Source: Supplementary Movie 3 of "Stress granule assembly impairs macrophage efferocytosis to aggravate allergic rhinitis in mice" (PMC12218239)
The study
The authors study stress granules, membraneless cytoplasmic assemblies of RNA-binding proteins and untranslated mRNA, in macrophages of the nasal mucosa, and test what they do in mouse models of allergic rhinitis.

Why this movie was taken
It is a FRAP (fluorescence recovery after photobleaching) test of how mobile G3BP1, a scaffold protein of stress granules, is in primary cells. Nasal mucosa macrophages, isolated from mice with induced allergic rhinitis, were transfected with GFP-tagged G3BP1 (green) and exposed to house dust mite allergen (HDM). In a rectangular region, a laser pulse bleaches 70-80% of the G3BP1-GFP fluorescence, and a confocal microscope then follows the signal. Single panel. The legend gives a time of 1 min; no clock is visible in the frames supplied, and the frame interval is not given. Printed scale bar 25 µm. The last usable frame is black with an orange arrow; what the arrow marks is not stated.

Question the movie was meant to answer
How does the G3BP1-GFP signal in the bleached region behave over time after the bleach pulse?

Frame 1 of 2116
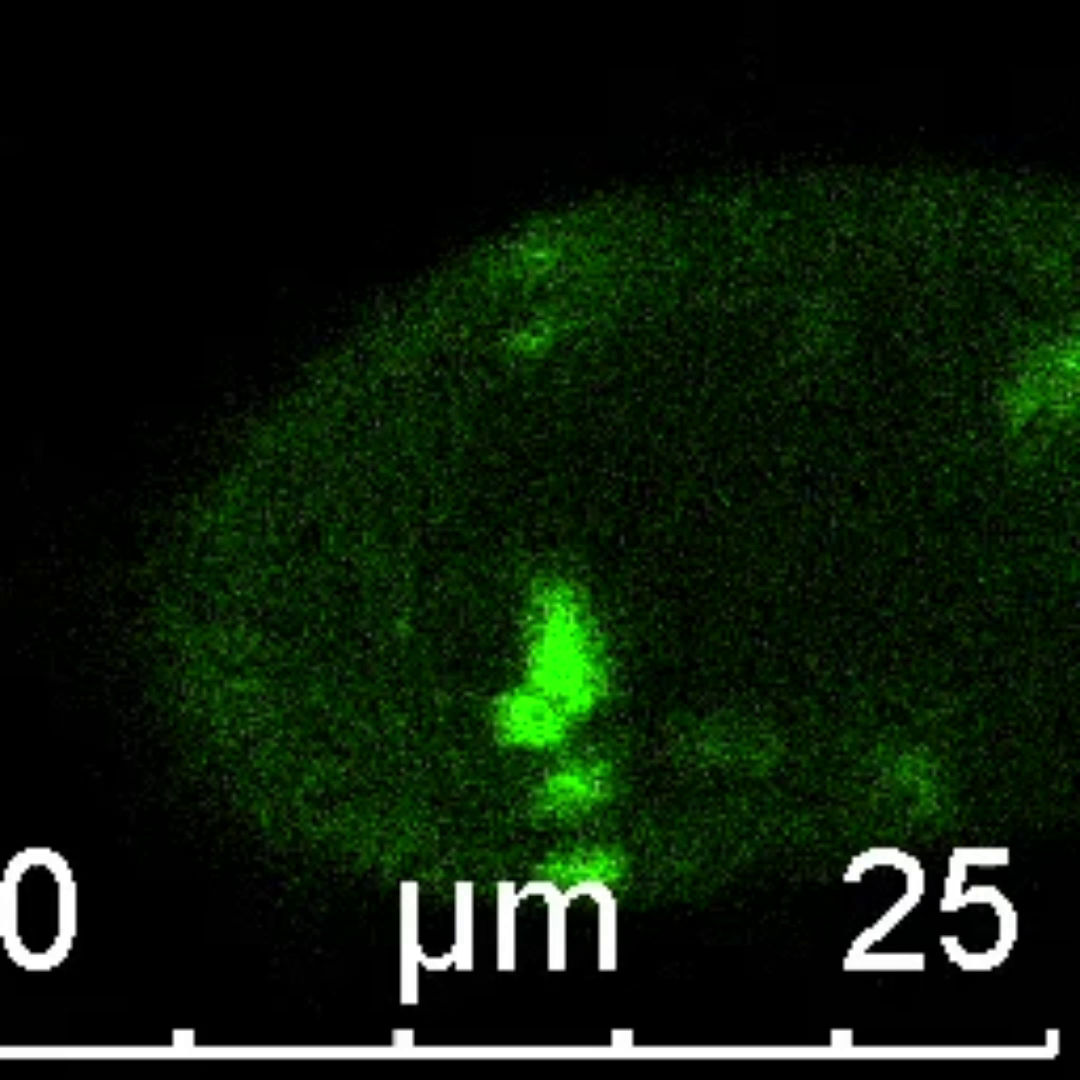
This macrophage from allergic nasal mucosa has gathered much of its G3BP1-GFP into a few dense cytoplasmic assemblies, leaving a dilute pool spread through the rest of the cell. The largest, about 3 µm long, abuts a rounder body about 1 µm across, as if granules had clustered or partly fused, and two smaller ones lie toward the nearby cell edge. Fainter patches sit elsewhere at the periphery. The broad dim area in the middle is probably the nucleus, which G3BP1 largely avoids.

In other cells, stress that blocks translation initiation releases mRNA from ribosomes. G3BP1 dimers bind that RNA and one another through many weak contacts, so protein and RNA condense without a membrane (PMC10824102), and molecules can keep exchanging with the cytosol. HDM exposure is the presumed trigger here, but overexpressed G3BP1 can also seed granules without stress (PMC13036192), and no second marker confirms their identity.

Bleaching will destroy fluorescence while leaving the protein in place. Any return must therefore come from unbleached G3BP1 moving in, from the cytosol or neighbouring parts of the granule; a persistent dark region would suggest a solid-like scaffold or a depleted supply. The main assembly is still intensely fluorescent, so this is probably the pre-bleach state, although its core is at the top of the display range, which hides its true starting level.

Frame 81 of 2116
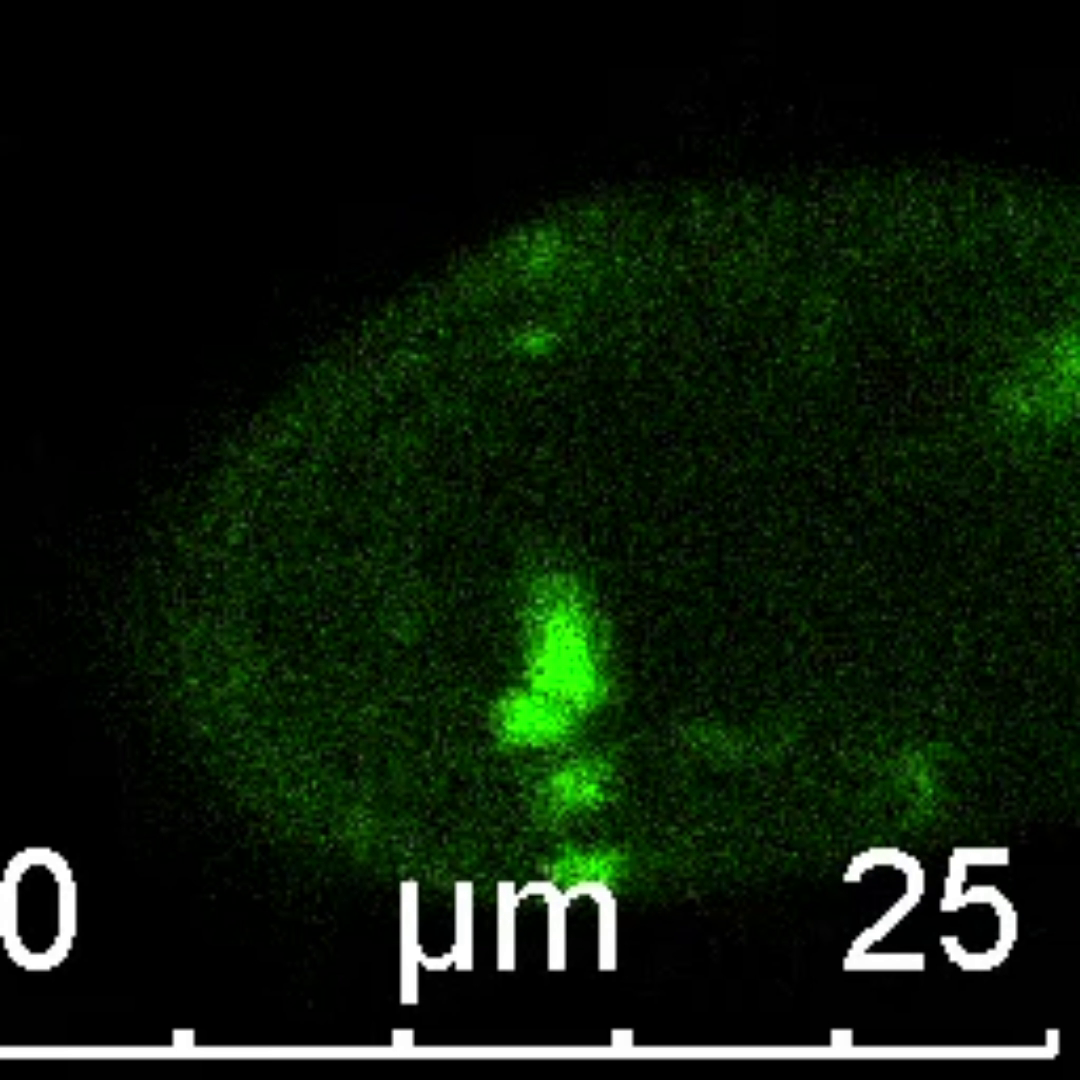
The granules hold their shape: none is bleached, fuses, splits or dissolves. The rounder neighbour and the two smaller granules lose only a few percent of their G3BP1-GFP signal, probably mild fading as scanning begins. The elongated granule's core is too bright for the display to show a similar loss, so this baseline is a floor rather than a full measure of its G3BP1. A nearly constant signal does not mean the molecules are still. G3BP1 could be entering and leaving each assembly at equal rates, and only bleaching will reveal that exchange.

The elongated granule and the rounder body beside it keep the notch between them and do not relax into one sphere. Simple liquid droplets in contact tend to coalesce, so the pair may be too viscous to merge quickly, held apart by a less mobile core or RNA network, or merely overlapping in depth. With no known frame interval, the wait may also be too short to tell. The dilute cytoplasmic pool persists around them, ready to supply unbleached protein.

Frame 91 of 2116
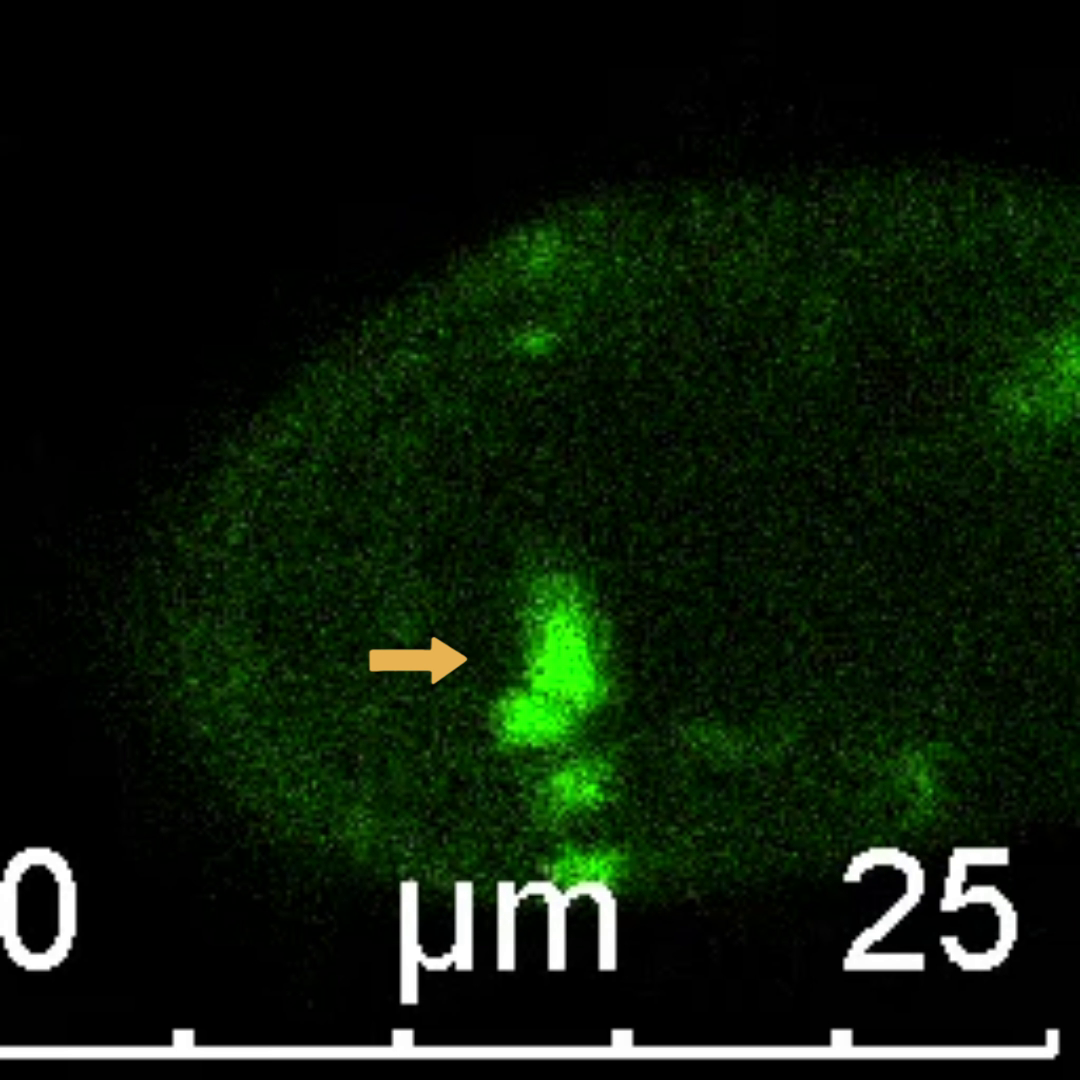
The G3BP1 assemblies do not visibly change, and no bleaching has occurred: the elongated granule, its rounder neighbour and the two smaller granules keep their shape and position. The fine speckle inside them is redrawn from one acquired image to the next while the outlines stay put, so the granules really are stable over this pre-bleach stretch. The touching pair still shows no fusion, although the wait is short.

An added arrow now points at the elongated granule, probably marking it as the bleach target. If the laser hits only that granule, the smaller ones can serve as controls for general fading or focus drift. The touching neighbour is a less clean control, because it might exchange G3BP1 directly with the target. Where signal returns first would then be informative: inward from the rim would favour supply from the cytosol, and from the contact side, supply from the neighbour.

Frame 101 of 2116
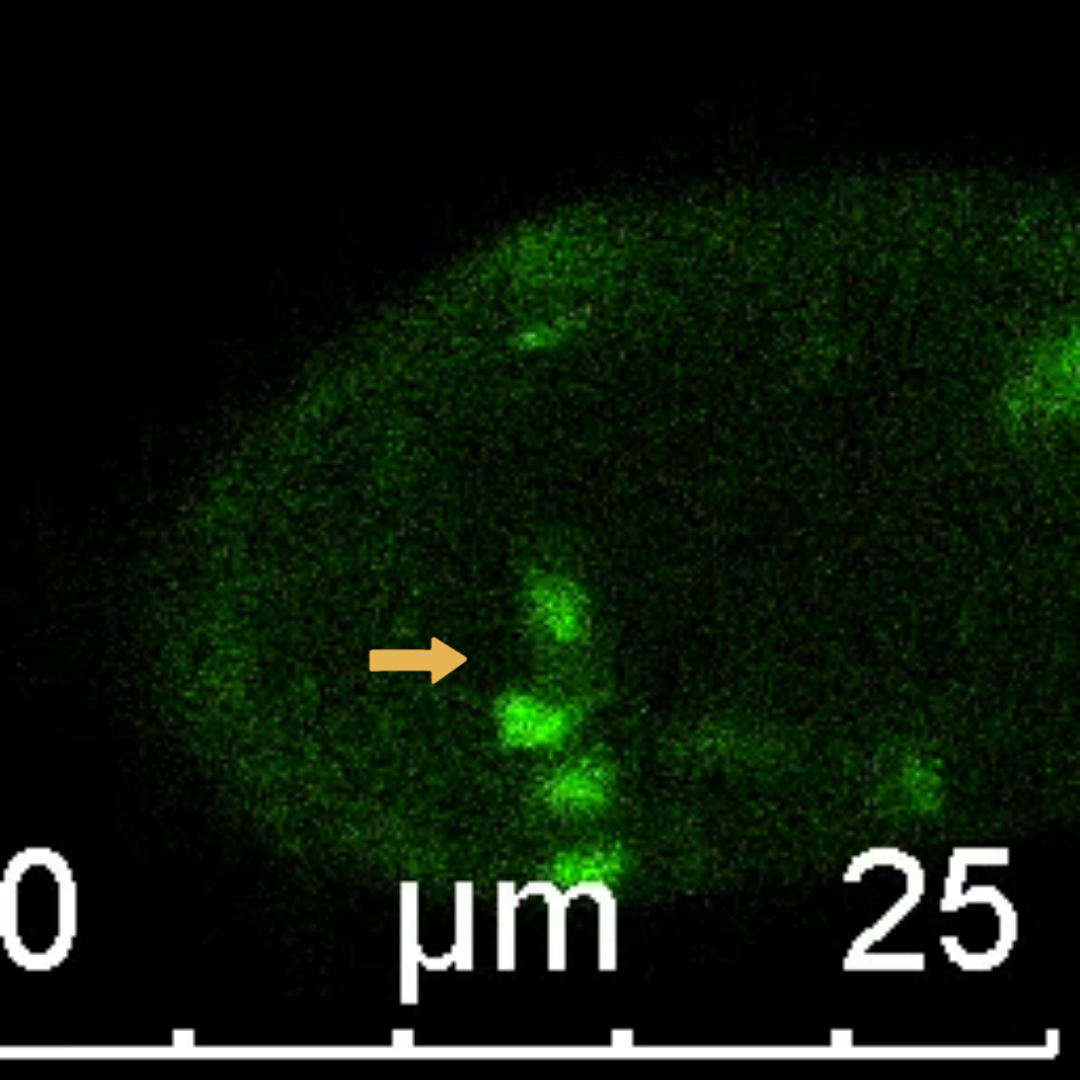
The laser has now destroyed about three quarters of the displayed G3BP1-GFP fluorescence in the middle and lower part of the elongated granule. The upper end still glows but loses roughly a fifth of its signal, and the touching neighbour about a seventh, probably because the edge of the bleached field or the blur around it reaches them. Dissolution or drift out of focus would hardly leave a gap this sharp while the two smaller granules barely change, so the scaffold is probably still there but dark. A faint residue fits incomplete bleaching, perhaps with some early return.

Because only part of the granule is bleached, unbleached G3BP1 lies at both ends as well as in the cytosol. The cell as a whole keeps roughly nine tenths of the displayed fluorescence in this optical section, so the supply is large compared with the loss. The clear borders show that bright and dark molecules have not yet mixed across the assembly, though this may simply mean little time has passed. Refilling from the ends would indicate movement within the condensate, whereas even brightening would favour cytosolic exchange.

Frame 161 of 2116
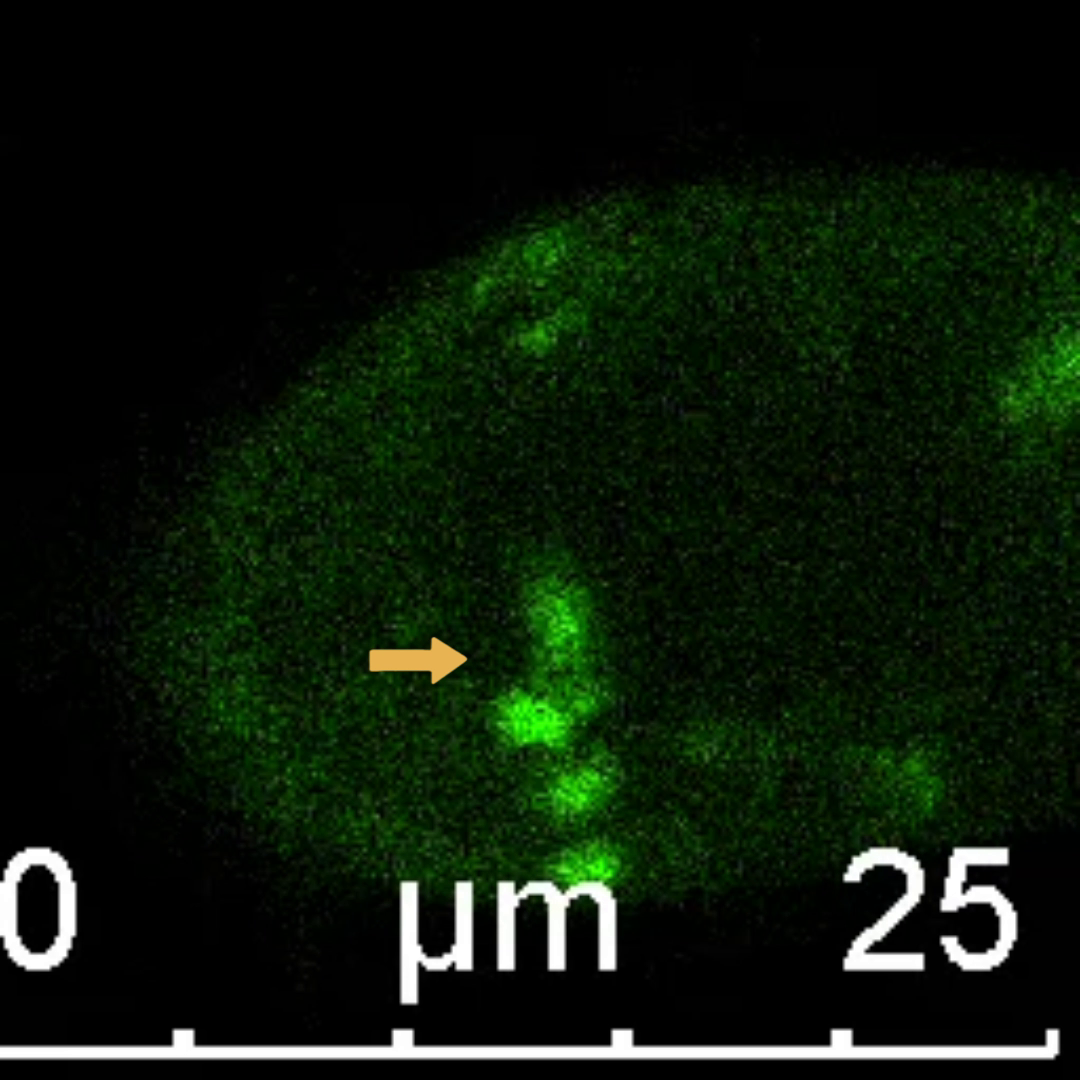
Unbleached G3BP1-GFP is moving back into the darkened part of the granule, so at least part of this scaffold protein is mobile. A dim bridge reappears across the gap soon after the bleach, then brightens little beyond the flicker between frames. It remains fainter than the upper end and the rounder neighbour, so recovery is only partial. The signal returns within the granule's former outline, supporting the view that the bleached scaffold stayed in place and dark molecules are being exchanged for fluorescent ones.

The source is still unclear. Signal appears early beside the rounder neighbour and then along the gap, with no clean front advancing from either end. Cytosolic exchange probably contributes, but over so short a distance movement within the condensate could look the same. The slower phase may reflect G3BP1 held longer by RNA and partner proteins, or a locally depleted fluorescent supply. The smaller granules stay broadly steady, arguing against a general brightness or focus change.

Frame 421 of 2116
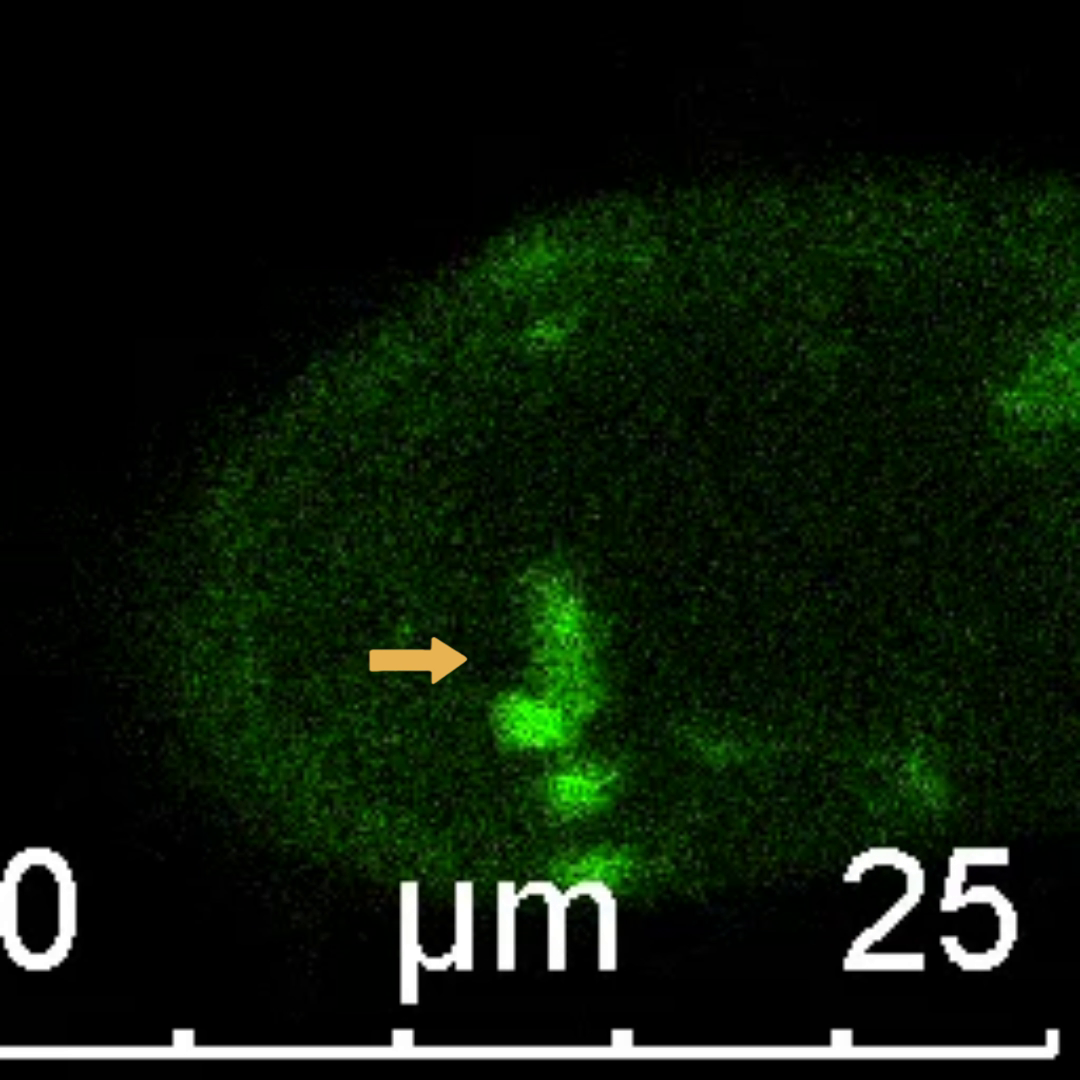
Unbleached G3BP1-GFP keeps entering the bleached segment, and the elongated granule is again nearly continuous from its upper end to the rounder neighbour. Most of the visible filling comes in the first half of the interval; later gains are hard to separate from flicker. My earlier hint of a stalled slow phase was therefore premature: a slower-exchanging pool was still turning over.

The bleached segment now comes close to the upper end in brightness, so the sharp bleach border has largely faded. Bright and dark molecules have probably mixed along the granule, while cytosolic exchange replaces others. The rounder neighbour does not clearly dim, which gives no sign that it is the main donor, though its bright core could hide a small loss.

The segment remains below the neighbour and its own intense pre-bleach signal. That shortfall could reflect G3BP1 held tightly by RNA and partners, fluorescent molecules lost to the pulse, or simply unfinished exchange. The granule keeps its elongated shape, so its molecules turn over without the whole body rounding up.

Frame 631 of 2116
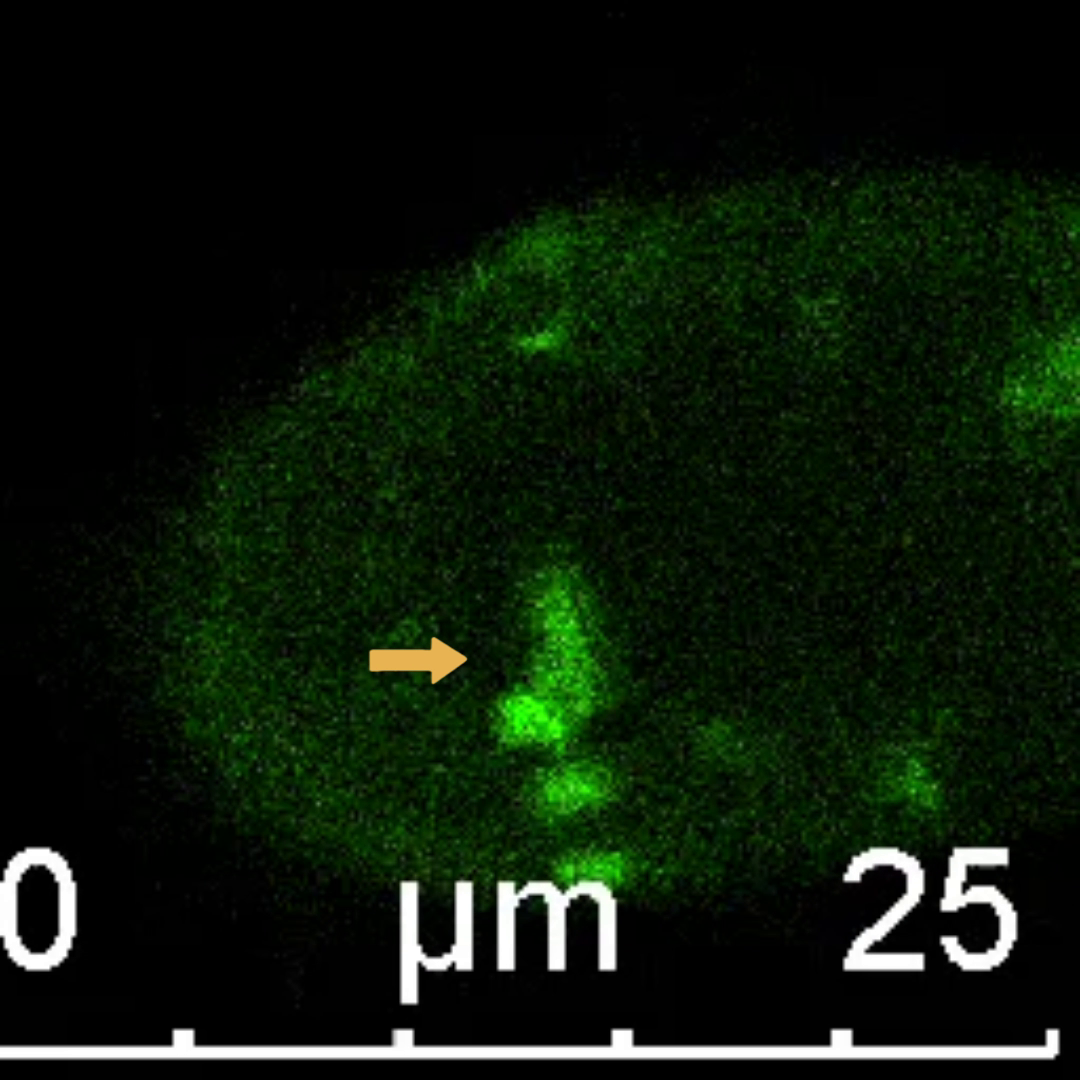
Unbleached G3BP1-GFP is still entering the bleached segment, but more slowly: averaged over neighbouring images, the share of the lost displayed signal that has returned climbs from about a third to nearly two fifths. The gain is smaller than the flicker of single images, so it is easy to miss by eye. The segment now blends into the upper end without a clear border, and the upper end holds its level, so most of this late gain looks like net entry from outside the granule.

The granule stays dimmer than the rounder neighbour and its own pre-bleach state. Because the pulse removed only about a tenth of the fluorescence in this section of the cell, a drained supply seems too small to explain the whole gap. Slow or tightly bound G3BP1 is more likely, although the supply in the rest of the cell is unseen.

The neighbour does not clearly dim, so it shows no sign of being the main donor. The touching bodies keep their notch, which supports slow or blocked fusion, though overlap in depth remains possible. G3BP1 can therefore exchange while the assembly's overall architecture persists.

